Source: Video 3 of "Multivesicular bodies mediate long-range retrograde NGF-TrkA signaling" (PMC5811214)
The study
The authors grow mouse sympathetic neurons in microfluidic chambers that separate distal axons from cell bodies, and ask which kinds of endosome contain the NGF receptor TrkA after its uptake in distal axons. The neurons come from Ntrk1-Flag knock-in mice, which make Flag-tagged TrkA from its own locus.

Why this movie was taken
It is one of a set of live recordings comparing TrkA with different endosome markers. Flag-TrkA (magenta) is labelled by giving fluorescent anti-Flag antibody to distal axons in the cold; NGF is then applied there and the cells are warmed. CD63-EGFP (cyan), delivered by lentivirus, marks multivesicular bodies; not every axon expresses the marker. The two channels were imaged consecutively. Panels: merge (top), Flag-TrkA (middle), CD63-EGFP (bottom). The axons lie in the chamber's middle grooves, next to the distal axon compartment; right is the retrograde direction, towards the cell bodies. Numbered circles mark tracked spots. Spinning disk, 37 °C, 2 frames per second, played at 15; printed clock 00:00 to 02:40 (min:s). No scale given.

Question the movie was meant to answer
Do TrkA and CD63 signals occur together in axons, and how, if at all, do the labelled spots move?

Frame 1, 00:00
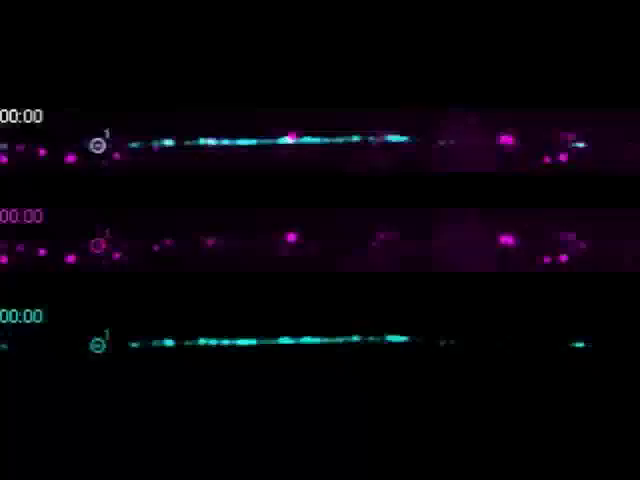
Sympathetic axons depend on NGF from their targets: NGF binds TrkA at the distal axon surface, the receptor is endocytosed, and dynein is known to carry signalling endosomes along microtubules to the cell body. Which endosome makes the trip is the open question. In a multivesicular body, the limiting membrane buds inward into intralumenal vesicles. Receptors in that membrane can still signal to the cytoplasm, whereas those sorted inside are shielded, and fusion with lysosomes would degrade them. CD63, a tetraspanin enriched on these vesicles, reports such late compartments.

At the start, discrete Flag-TrkA puncta already occupy the grooves. Because antibody was given only to distal axons, these are probably receptors internalised there and carried this far, though a still frame cannot show movement. CD63-EGFP fills one stretch of axon with closely packed, partly merged spots, so this neurite is rich in CD63 compartments. Many TrkA puncta lie off that line, probably in neighbouring axons lacking the marker, so they say nothing against CD63 association. Along the line, one bright TrkA punctum and several faint ones overlap or abut CD63, but such crowding makes chance overlap likely. Tracked spot 1, distal to the dense stretch, carries weak signal for both markers; joint movement would be the stronger test of a shared organelle.

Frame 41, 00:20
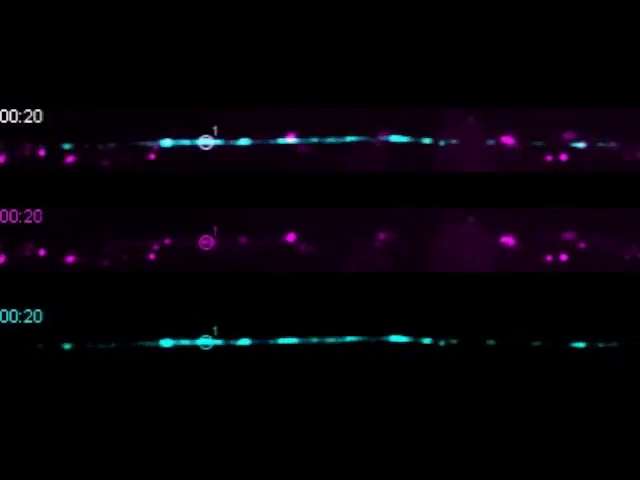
A compartment carrying both TrkA and CD63 is moving retrogradely. In spot 1 the two signals travel together from the distal side into the CD63-rich stretch, as expected if TrkA rides in a multivesicular body. It runs fast until about 00:05, then only creeps until 00:19 beside a CD63 compartment already there, and jumps forward at 00:20. Such run-and-pause movement suits dynein on microtubules, with the slow phase perhaps reflecting crowding, motor detachment or opposing kinesin. A CD63 spot and faint TrkA remain at the pause site, so lasting fusion seems unlikely, although neighbours this close could exchange identities in the tracking. At 00:20 spot 1 lands on a faint TrkA punctum and a CD63 compartment that have both stood there since the start, so overlap at this site is weak evidence; the co-movement before 00:05 is better.

Motility is selective. Most bright TrkA puncta stay put, while one just off the CD63 line advances retrogradely in steps without detectable CD63, possibly in a non-expressing axon. Another CD63 spot enters distally around 00:10 and later advances, with no clear TrkA. Co-transport therefore does not show whether TrkA sits on the limiting membrane or inside.

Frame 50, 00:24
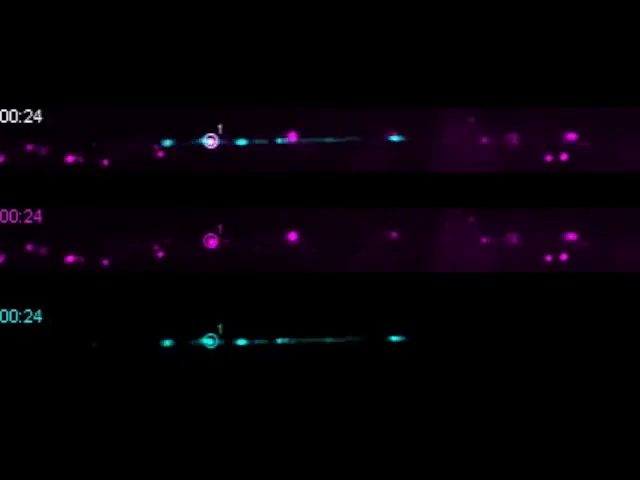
Spot 1 has almost stopped, with TrkA and CD63 still together, but on a site where a faint TrkA punctum and a CD63 compartment were already standing, so its own signals cannot be separated from theirs. It creeps retrogradely only slightly between 00:21 and 00:23, so this looks like a second pause, from motor detachment, balanced opposing motors or crowding.

Other compartments in the same line keep moving. A small TrkA punctum just ahead of spot 1 runs retrogradely from 00:20 and reaches the bright stationary TrkA by about 00:23, without a CD63 spot that clearly follows it. The CD63 compartment distal to the dense stretch runs towards it, and another moves retrogradely away from the stretch's proximal end, both without clear TrkA. Carriers in one neurite therefore start and stop independently.

At 00:24, CD63 signal drops abruptly along the whole line while TrkA in spot 1 brightens and another bright TrkA punctum, further proximal, dims. Such simultaneous change probably reflects a focus shift, not loss of multivesicular bodies or receptor uptake by spot 1.

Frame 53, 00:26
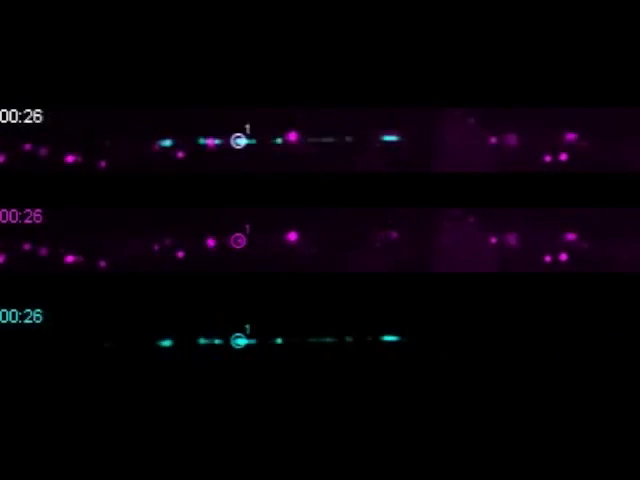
Spot 1 has left its pause, separating from the TrkA punctum that had stood at that site since before it arrived. By 00:25 a fainter TrkA punctum lies just retrograde of the bright one; at 00:26 the bright one remains at the pause site, while the tracked faint one overlaps the next CD63 compartment. A carrier that regains net dynein-driven movement while its neighbour stays put explains this better than fission, although an identity switch in the tracking is possible. The TrkA left behind is still unusually bright after spot 1 has gone, so overlap of two puncta cannot fully explain the 00:24 brightening; the focus shift probably contributed.

This step is weak evidence for co-transport, because the CD63 compartment now circled was largely already there and the faint TrkA showed little CD63 as it emerged. CD63 faded further along the whole line at 00:25 and partly returned by 00:26, supporting a technical cause.

The TrkA punctum just off the CD63 line also advances retrogradely while its faint neighbour stays, so motility is set carrier by carrier.

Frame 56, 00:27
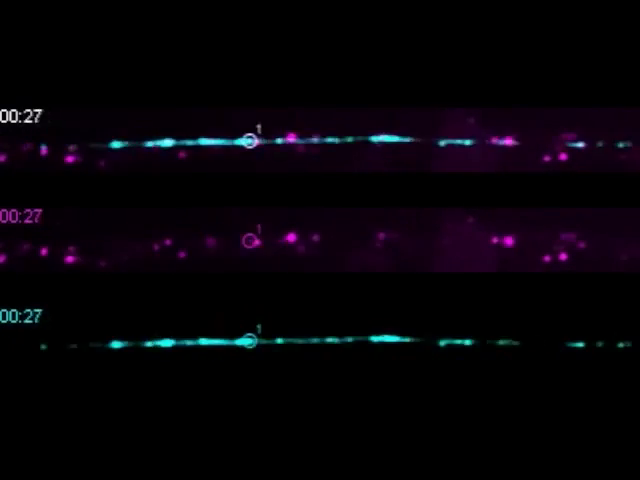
The axon's CD63 compartments cannot have multiplied in half a second: both channels hold still through 00:26, then CD63 brightens along the whole line at 00:27 and dim gaps fill in. This is probably a focus recovery, so positions across the jump cannot give speeds. Fixed TrkA puncta keep their places, so the field itself has not changed.

The brighter view shows that CD63 compartments also lie far proximal to the dense stretch, apparently in the same neurite. A bright TrkA punctum there overlaps faint CD63, so I should not treat dark stretches along this line as lacking multivesicular bodies.

Spot 1 has been placed slightly further retrograde, on strong CD63, but the clear TrkA punctum sits at or just beyond the circle's proximal edge. Sequential imaging could offset a moving carrier this way, though two neighbours are equally possible. TrkA at the pause site has not gone; it has fallen back to roughly its faintness before spot 1 arrived, as expected for a standing punctum once focus recovers.

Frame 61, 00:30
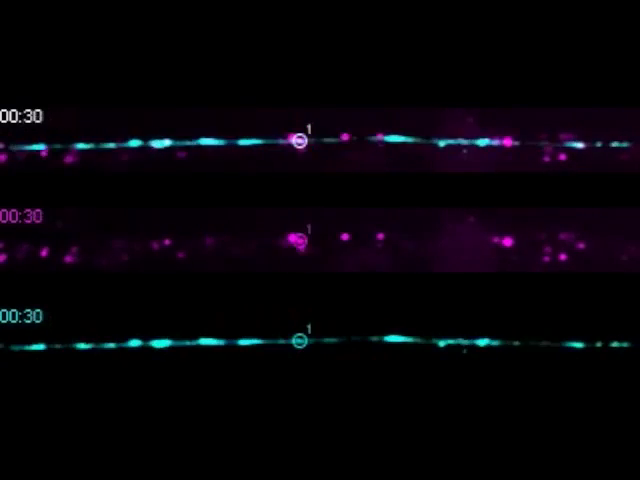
The compartment in spot 1 has resumed retrograde transport and left the dense stretch, now with stronger evidence that TrkA and CD63 share it. At 00:28 TrkA still leads the circled CD63 slightly. By 00:29 a small CD63 spot has separated from the stretch as TrkA reaches the bright TrkA punctum that stays put just beside the line. By 00:30 both signals lie together proximal to that punctum. Passing it without displacing it fits dynein moving one carrier past another that is unattached, tethered or in a neighbouring axon. This weakens the two-neighbours reading of the offset at 00:27, although the bright punctum blurs the tracked TrkA at 00:29.

Another TrkA punctum ahead advances retrogradely, overlaps a CD63 compartment around 00:28 and lies clear of bright CD63 by 00:30, so that overlap was probably chance. CD63 spots also fill the distal line from 00:29, probably new retrograde arrivals, though focus may contribute.

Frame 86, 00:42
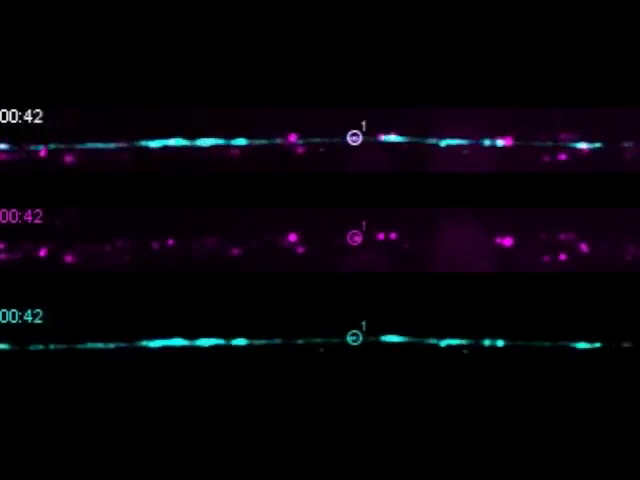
The compartment in spot 1 now gives the clearest evidence so far that TrkA and CD63 share a carrier. It crosses a stretch with few other CD63 compartments, and a small CD63 spot stays with the TrkA throughout. It barely moves until 00:31, runs retrogradely to 00:36, nearly stalls to 00:38, creeps, then speeds up after 00:40. Stalls on this sparse stretch argue that crowding is not required; motor detachment or opposing motors could suffice. The fainter TrkA resolved beside the stationary bright punctum stays behind, so it contributed to the blurred overlap at 00:30.

CD63 is not detectable on every moving TrkA carrier. The punctum ahead advances in steps, passes a stationary TrkA punctum around 00:40 and emerges beyond it, with no clear CD63 of its own, possibly in a non-expressing axon. Further proximally, a CD63 compartment drifts retrogradely until it abuts stationary bright TrkA, showing how overlap can arise without co-transport. Nearest the cell body, another CD63 compartment without clear TrkA moves the other way, drifting distally from about 00:35 to join a cluster by 00:42, so CD63 compartments are not all drawn retrogradely.

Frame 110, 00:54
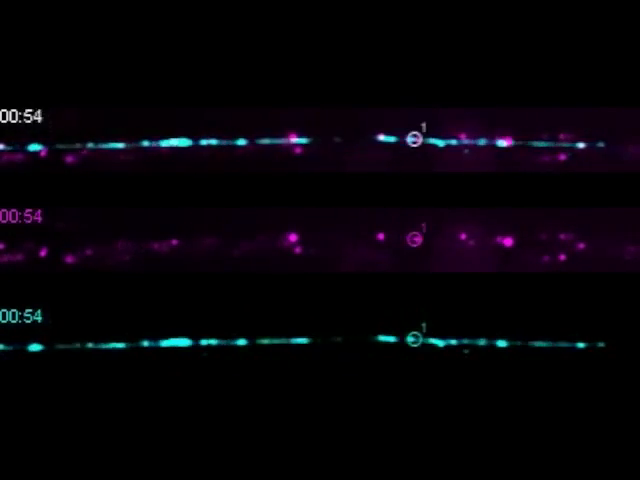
CD63 traffic in this neurite now clearly runs in both directions. While spot 1 goes retrogradely, a CD63 spot leaves a proximal cluster about 00:45 and runs distally, reaching the compartment beside the bright proximal TrkA by 00:50; a second follows from about 00:48. Neither carries detectable TrkA. Kinesin probably drives them, since nearby puncta stay fixed.

The compartment in spot 1 passes a second stationary TrkA punctum with CD63 still close to its TrkA. It reaches the punctum by about 00:44, nearly stalls there until 00:48, moves past by 00:50, pauses again, then runs on after 00:52. The stationary TrkA stays behind with CD63 beneath it, so each carrier's motors or tethers, rather than bulk flow, probably decide whether it moves. Inside this CD63 patch the two signals cannot be matched, but a small CD63 spot separates with the TrkA by 00:54. TrkA leads it slightly, as sequential imaging of a moving carrier could produce, though a neighbouring CD63 compartment is possible.

The TrkA punctum ahead runs until about 00:50, then almost stops. At 00:46 it crosses a gap with no detectable CD63, just off the line, which strengthens the case for a CD63-negative carrier or a non-expressing axon. Distally, CD63 compartments advance from the dense stretch to the bright stationary TrkA by 00:48, creating overlap without co-movement.

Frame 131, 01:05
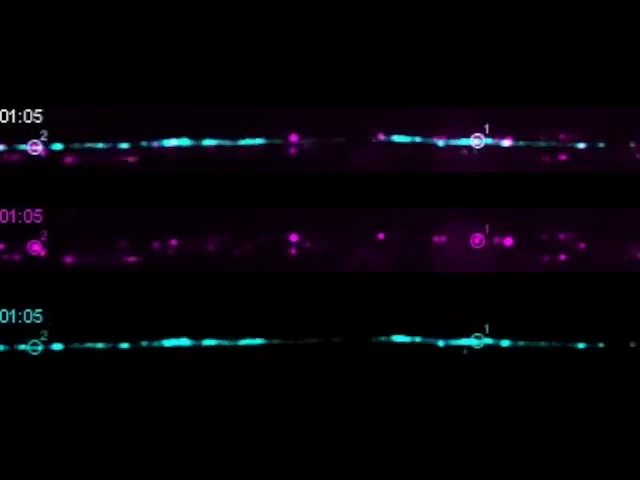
The axon is now feeding a train of CD63 compartments retrogradely, and the bright TrkA punctum they had overlapped stays behind, confirming a chance overlap. At least one CD63 compartment crosses the gap between 00:56 and 00:58 with a faint, elongated TrkA signal. Both pass the next stationary TrkA punctum by about 01:00, so this may be a second shared carrier, or two running closely, though by 01:05 the neighbouring CD63 is too crowded to match.

Spot 1 nearly stalls from 00:56 to 01:00 with CD63 in the circle, runs quickly to 01:03, then slows. It ends where the TrkA punctum ahead had paused after a short advance around 01:00, so the two probably overlap and spot 1's identity is less certain.

Bright TrkA enters distally by 01:03 and is tracked as spot 2, with weaker CD63; one position cannot yet show co-transport. Off the CD63 line, another TrkA punctum leaves a stationary one and advances without detectable CD63, possibly in a non-expressing axon.

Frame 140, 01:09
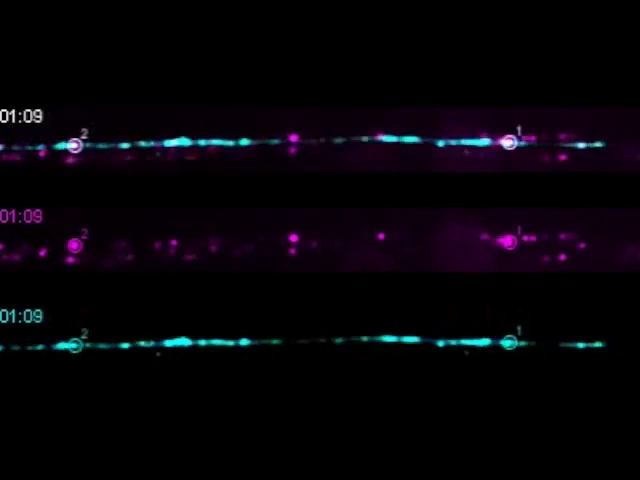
The bright TrkA carrier tracked as spot 2 is moving retrogradely, so it is not a fixed overlap. It edges forward to 01:06, covers most of its distance by 01:08, then slows. It leaves a smaller TrkA punctum behind where the two had blurred together, which again suggests motility is set carrier by carrier. By 01:08 it reaches the leading side of a CD63 compartment that had been ahead of it, and CD63 now extends under the TrkA. That fits a shared multivesicular body passing a stationary one, but the passage itself is not resolved, so the CD63 could belong to the neighbour.

Spot 1 runs into the stationary bright TrkA punctum by 01:08, with another TrkA carrier catching up from behind. By 01:09 TrkA emerges beyond them, so spot 1's identity is now uncertain.

Off the line, a faint, elongated TrkA signal advances steadily without detectable CD63, possibly in a non-expressing axon. CD63 compartments keep crossing the sparse gap, mostly without clear TrkA.

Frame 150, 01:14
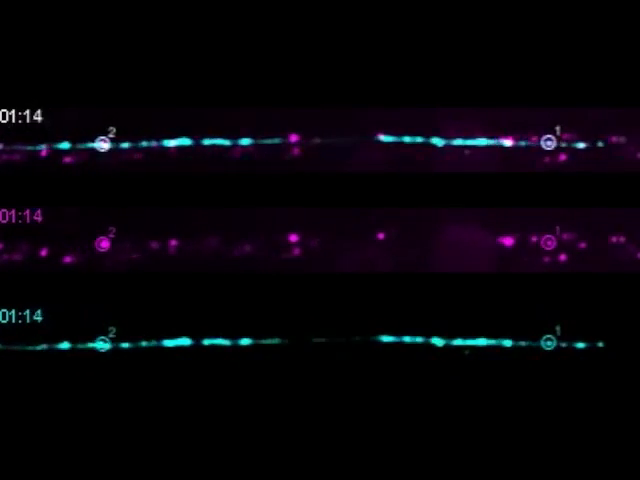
The carrier tracked as spot 2 now shows much more convincingly that it is a multivesicular body carrying TrkA. It pauses until about 01:10 and edges forward by 01:11, when the joined CD63 signal resolves into two: one compartment stays put and the other remains under the bright TrkA. Both markers then move retrogradely through 01:13 to 01:14, so the CD63 was not merely the stationary neighbour's, the doubt I raised at 01:09. By 01:14 it reaches a fainter CD63 spot ahead, so the brighter overlap there may include both.

The carrier labelled spot 1 leaves the stationary bright TrkA as a faint TrkA punctum, and by 01:13 a small CD63 spot accompanies it across the sparse stretch. Co-transport therefore resumes, although its identity through the cluster stays uncertain. Another small TrkA punctum emerges behind it.

Just off the line, paired TrkA puncta run faster until about 01:13, then stop, without detectable CD63, possibly in a non-expressing axon.

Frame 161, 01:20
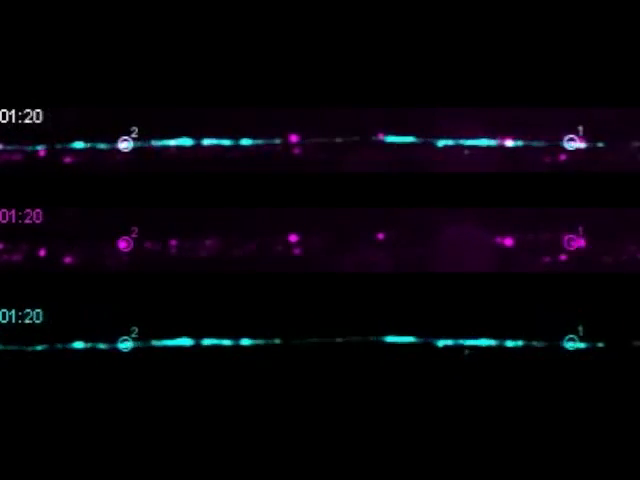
The carrier tracked as spot 2 keeps both markers as it runs retrogradely again, in steps to about 01:18, then stops until 01:20. That extends the evidence that TrkA travels with a multivesicular body. It stops where a small CD63 compartment was already standing, so CD63 under it now probably comes from both and cannot show fusion. The bright CD63 compartment behind advances over the same period without clear TrkA, while TrkA puncta just off the line stay put, so movement remains selective and not every CD63 compartment carries detectable receptor.

Spot 1 creeps until 01:16, then speeds up towards 01:20. The TrkA punctum behind it catches up by about 01:16, and by 01:18 a bright TrkA punctum lies just ahead. One may have overtaken the other, so identity is again uncertain. By 01:20 both reach a CD63 compartment that had held still, making overlap there weak evidence.

Behind spot 1, CD63 compartments without detectable TrkA move distally from about 01:17 to 01:20, towards the bright stationary TrkA, while spot 1 itself goes retrogradely. Opposite movement along one short stretch points to kinesin as well as dynein at work, not drift.

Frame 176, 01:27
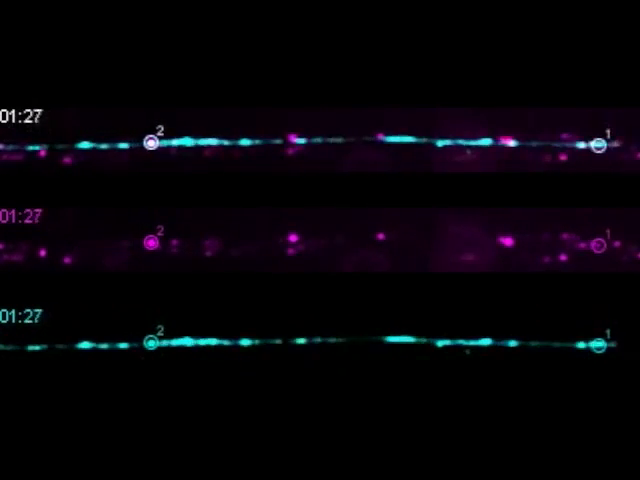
The carrier tracked as spot 2 leaves a CD63 compartment behind but takes CD63 signal with it, so its TrkA probably does travel in a multivesicular body. It first slips slightly distally around 01:20 to 01:21, perhaps pulled by opposing motors, recovers by 01:22, then by 01:25 crosses into a stretch where CD63 had been faint and stalls beside the dense stretch. This resolves the 01:20 overlap and argues against lasting fusion there. A fainter TrkA punctum just ahead stays close to its place, so the field has not shifted.

Spot 1 weakens as evidence. A fainter TrkA punctum pulls ahead of it by 01:22, while brighter TrkA stays in the circle, merged with a punctum that had long stood there. By 01:25 the circle has moved on with CD63 but only weak TrkA, and the standing punctum is left behind. Another CD63 compartment runs up behind it, leaving the stationary bright TrkA.

In the sparse gap, a CD63 spot without TrkA moves distally from about 01:24 to 01:27, probably driven by kinesin.

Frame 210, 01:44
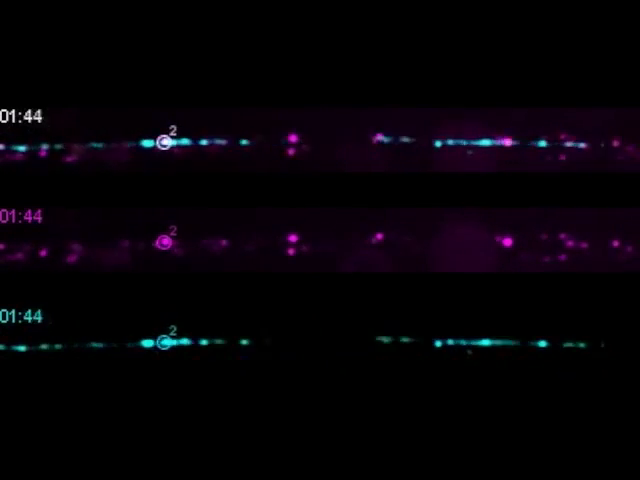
A third carrier, untracked, now gives strong evidence that TrkA and CD63 can share one compartment, because both reverse direction together. Near the site where spot 1 was last well seen, a TrkA punctum and a CD63 spot separate from a standing pair from about 01:32, move distally in step until about 01:39, then return retrogradely by 01:42. The standing TrkA and CD63 beside them hold still, so this is not drift; kinesin competing with dynein is the likely cause. In purified systems, opposing motors alone can produce such pauses and reversals (PMC10662051).

Carrier 2 has nearly lost net transport but keeps CD63 under its TrkA as it creeps into the dense stretch. A CD63 compartment with no clear TrkA runs up behind it until about 01:41, then stops against its distal side, so crowding may hold both.

Spot 1 passes out of view after 01:30, but its exit is poor evidence for co-transport. The circle jumps to the faint TrkA previously just ahead, while the TrkA and CD63 it had enclosed probably stay behind; they may be the reversing carrier.

Other CD63 compartments without clear TrkA move both ways: one runs distally from about 01:34 to 01:38 and meets one coming retrogradely from the stationary bright TrkA. CD63 dims along the whole line by 01:44, probably from focus.

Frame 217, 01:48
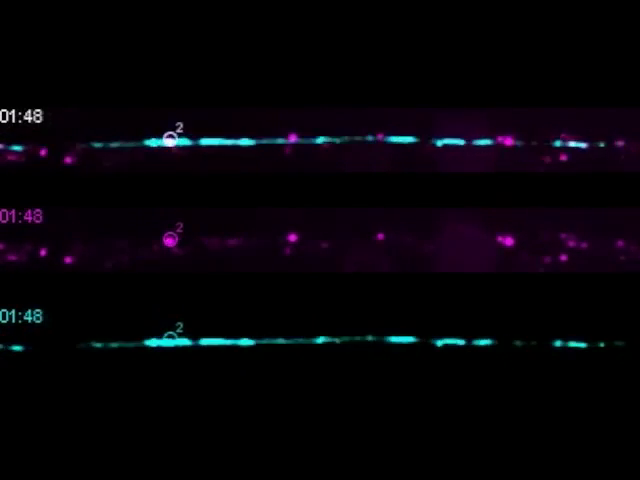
The carrier tracked as spot 2 stays nearly paused, then creeps retrogradely after about 01:46 with CD63 still under its TrkA, although crowding now makes this overlap uninformative.

Smaller carriers pass through the same stretch. A TrkA punctum ahead steps retrogradely away from a faint CD63 signal and closes on a CD63 compartment that stays put. Behind it, faint TrkA just proximal to spot 2 at 01:45 seems to advance, overlapping a stationary CD63 compartment at 01:46 and lying beyond it by 01:47. If this is one punctum, CD63 crowding alone cannot explain spot 2's pause; weak or opposed motors, or a tether, become more likely.

At 01:48 CD63 brightens and fills gaps along much of the axon, while TrkA ahead blurs and some off-line TrkA dims or sharpens. A focus change or recording gap probably contributes. A faint CD63 spot already visible in the sparse gap at 01:47 suggests some compartments were there or arriving, but the jump cannot give speeds.

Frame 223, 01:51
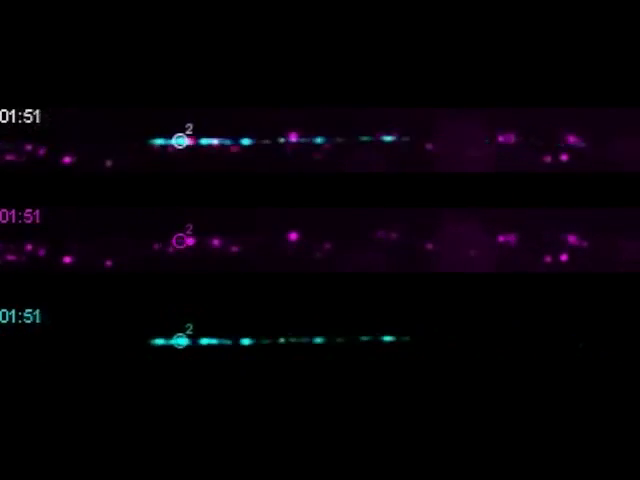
The TrkA carrier tracked as spot 2 starts retrograde movement again, and its link to CD63 becomes less certain. It holds still at first, creeps forward by 01:50 with CD63 beneath it, then by 01:51 bright TrkA lies just beyond the circled CD63 compartment, in a gap with little CD63. A moving multivesicular body imaged one channel at a time could show this offset. Alternatively, TrkA has left a neighbouring compartment behind; a single displaced position cannot decide, and earlier co-movement remains the better evidence.

CD63 disappears from both ends of the line and dims in between, while several TrkA puncta sharpen or blur, so focus drift is likelier than loss of compartments. The dense stretch now resolves into separate CD63 compartments, favouring clustering over one long fused organelle. Just ahead, a TrkA punctum that stays put overlaps one of these; it lies where spot 1 paused at 00:20, so it is probably the same long-standing punctum and not a carrier newly paused.

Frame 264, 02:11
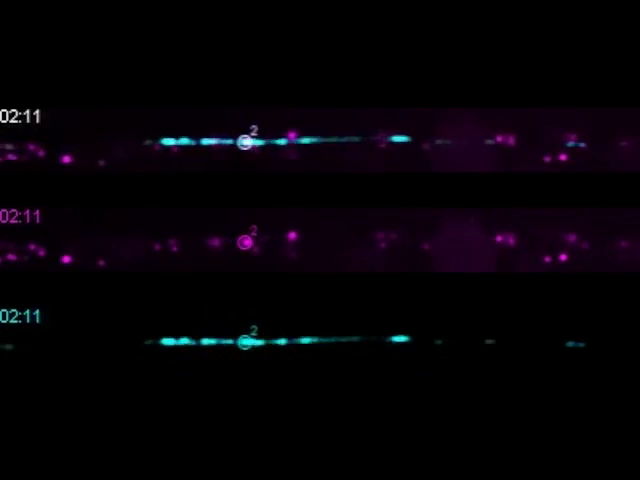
The carrier tracked as spot 2 is moving retrogradely again, slowly and for about 20 seconds, and it passes the stationary TrkA punctum I flagged at 01:51. It moves fastest between about 01:54 and 01:58, when its TrkA merges with that punctum, so the brightening is probably overlap. It then creeps on, and by 02:08 the fainter punctum is left behind beside its CD63 compartment. This is probably passage rather than fission, though the crossing is unresolved. CD63 stays under the TrkA, and at 01:58 it forms a distinct spot. This makes the 01:51 offset look more like sequential imaging than TrkA leaving CD63, although neighbouring CD63 blurs the match again by 02:11.

Ahead of it, traffic runs both ways. Between about 01:57 and 02:02, CD63 spots without TrkA move distally towards the dense stretch, probably by kinesin, while a small TrkA punctum just off the line runs retrogradely past them until 02:02 without CD63, possibly in a non-expressing axon. Opposite movements at one place and time rule out drift as the cause.

By 01:53 CD63 returns abruptly in the dense stretch and the gap but stays nearly absent distally and weak proximally, so focus rather than loss of compartments explains the dimming, and the ends of the axon cannot be judged.

